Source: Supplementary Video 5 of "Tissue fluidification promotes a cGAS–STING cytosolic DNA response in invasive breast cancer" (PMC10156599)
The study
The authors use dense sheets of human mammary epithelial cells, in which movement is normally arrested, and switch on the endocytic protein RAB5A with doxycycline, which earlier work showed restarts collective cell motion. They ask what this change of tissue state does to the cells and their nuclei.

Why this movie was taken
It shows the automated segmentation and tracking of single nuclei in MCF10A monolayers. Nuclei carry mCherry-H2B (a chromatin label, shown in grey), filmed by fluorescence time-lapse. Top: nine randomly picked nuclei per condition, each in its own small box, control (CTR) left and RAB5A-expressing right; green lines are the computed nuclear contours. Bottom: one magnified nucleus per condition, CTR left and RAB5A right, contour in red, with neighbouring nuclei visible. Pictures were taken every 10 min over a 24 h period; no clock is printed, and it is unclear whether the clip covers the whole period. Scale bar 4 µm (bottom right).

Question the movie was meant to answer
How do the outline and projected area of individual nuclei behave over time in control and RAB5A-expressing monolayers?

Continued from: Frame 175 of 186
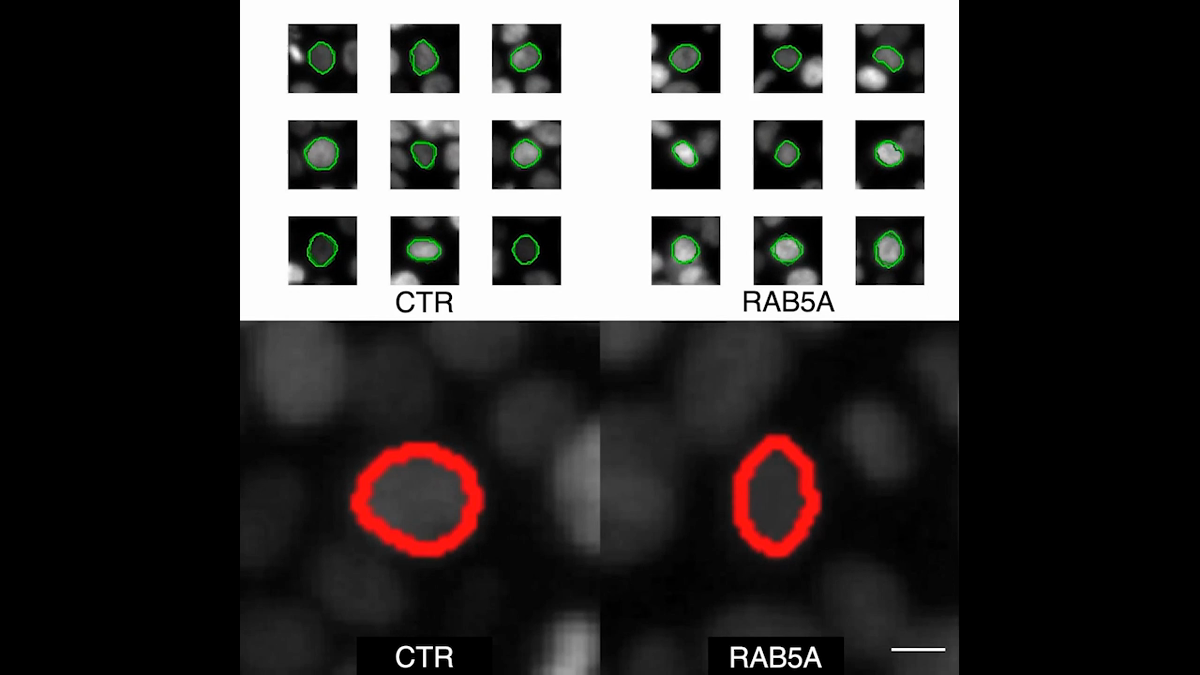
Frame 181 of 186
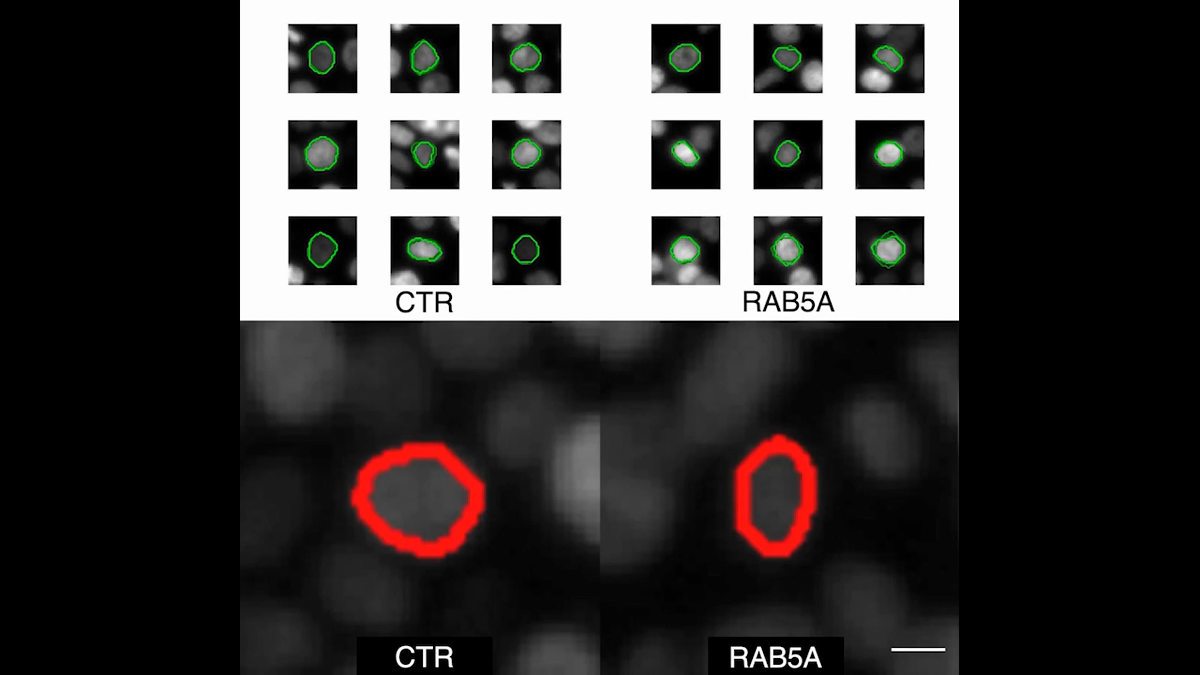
The control tissue now deforms its nuclei about as visibly as the RAB5A tissue. The magnified control nucleus loses its rounded shoulder and becomes straight on the side facing a dim neighbour, while its opposite side holds. That neighbour may be pressing on it, but a dark gap separates the nuclei and faint signal may lie outside the straight edge, so cytoskeletal tension or a clipped contour could explain it. A small-box control also goes from a smooth oval to a tilted, slightly waisted shape, and another lengthens slightly beside two compact bright masses, probably a neighbour in late division.

The magnified RAB5A nucleus only slims slightly and stays upright, as the neighbour above it lengthens and leans and the presumed daughter widens a little, suggesting continued re-expansion after mitosis. Among the small boxes, one RAB5A nucleus flattens and dents on top, the earlier bean remains curved, and an upright oval becomes broader and less upright, losing about a tenth of its area. Nuclei in both sheets therefore remain deformable; any RAB5A effect must come from measuring many nuclei.

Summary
In a packed epithelium, each nucleus balances lamina and chromatin stiffness against cytoskeletal and neighbour forces. RAB5A, which promotes endocytosis, is known from earlier work to restart collective motion, which could vary those forces. The clip shows 31 successive pictures, each held for six frames; at the stated 10 min interval it spans about 5 h, not 24 h. Its divisions fit this: a plate becomes two masses within one or two pictures, and other human epithelial cells spend about 10 min in metaphase (PMC12935310).

The magnified control nucleus stayed a smooth oval past a neighbour's division (frames 37–49, ~1–1.3 h), though its axis swung about 30°. It became nearly circular (frame 91, 2.5 h), then flattened facing another division (frame 103, ~2.8 h) and stayed broad, ending with one straight side. The magnified RAB5A nucleus turned from sideways (frame 1) through oblique (frame 103) to nearly upright (frame 151, ~4.2 h). Its earlier lobes and area jumps were probably contour errors. A small-box RAB5A nucleus was squeezed as a bright neighbour arrived (frame 127, 3.5 h), stayed elongated, then became a bean (frames 175–181, ~5 h) beside that neighbour. Cells divided in both sheets, and controls also reshaped.

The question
The movie answers this partly. Nuclear outlines fluctuate in both conditions over tens of minutes, and several changes reverse within an hour or two. Some RAB5A nuclei offer clear notches, squeezing and sustained turning (frames 49, 67–91, 127, 181). However, controls reorient, flatten and become waisted too (frames 61, 103, 133–151, 181).

Projected area fluctuates similarly. In the small boxes, the median change per picture is about 3.5% in control and 4% in RAB5A nuclei, and the largest swing is a control whose area falls by nearly half and then largely recovers. The magnified control drifts from about 42 to 47 µm². Its RAB5A counterpart stays near 30–34 µm² except in frames 25–61, 79 and 91, when the contour takes in an overlapping neighbour, and frame 85, when it shrinks to a strip. Nine small-box nuclei per condition show no clear difference, which does not exclude one in larger samples, and centring each nucleus removes its migration.

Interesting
1. Some nuclei may rotate rather than reshape. A small-box RAB5A nucleus turned about 100° in one sense in 40 min (frames 67–91), and the magnified RAB5A nucleus turned about 70° while staying elongated; the magnified control changed axis through a nearly round state. RAB5A may promote rotation. Confidence is low, with few nuclei. Tracking chromatin landmarks or photobleached marks with a cell-border label would separate rotation from reshaping.

2. A dividing cell may deform a nearby interphase nucleus. Four divisions probably occurred around the magnified control; it flattened facing one daughter (frame 103) and became pointed toward another dividing cell (frame 151), yet two earlier divisions had little effect on its roundness, and its axis began turning before the third split. Confidence is low to moderate for the timing, low for cause. Aligning many nuclei to nearby anaphases, with mitosis blocked as a comparison, would test it.

3. Nuclei in both conditions brightened as they shrank and dimmed as they spread, without dividing (frames 19–49, 133–151, 175); area and mean mCherry-H2B were strongly anticorrelated in most. Total label was therefore roughly kept, and the nucleus probably changed height or chromatin packing. In MCF10A sheets nuclear height is normally uniform and depends on cell–cell adhesion (PMC4726213), so height changes could report local loss of tension. In RAB5A tumour spheroids, single nuclei are stiffer (PMC12442610), which may oppose deformation. Confidence is moderate for the pattern, low for the cause. Three-dimensional imaging of volume and integrated H2B, plus a compaction sensor, would distinguish these.

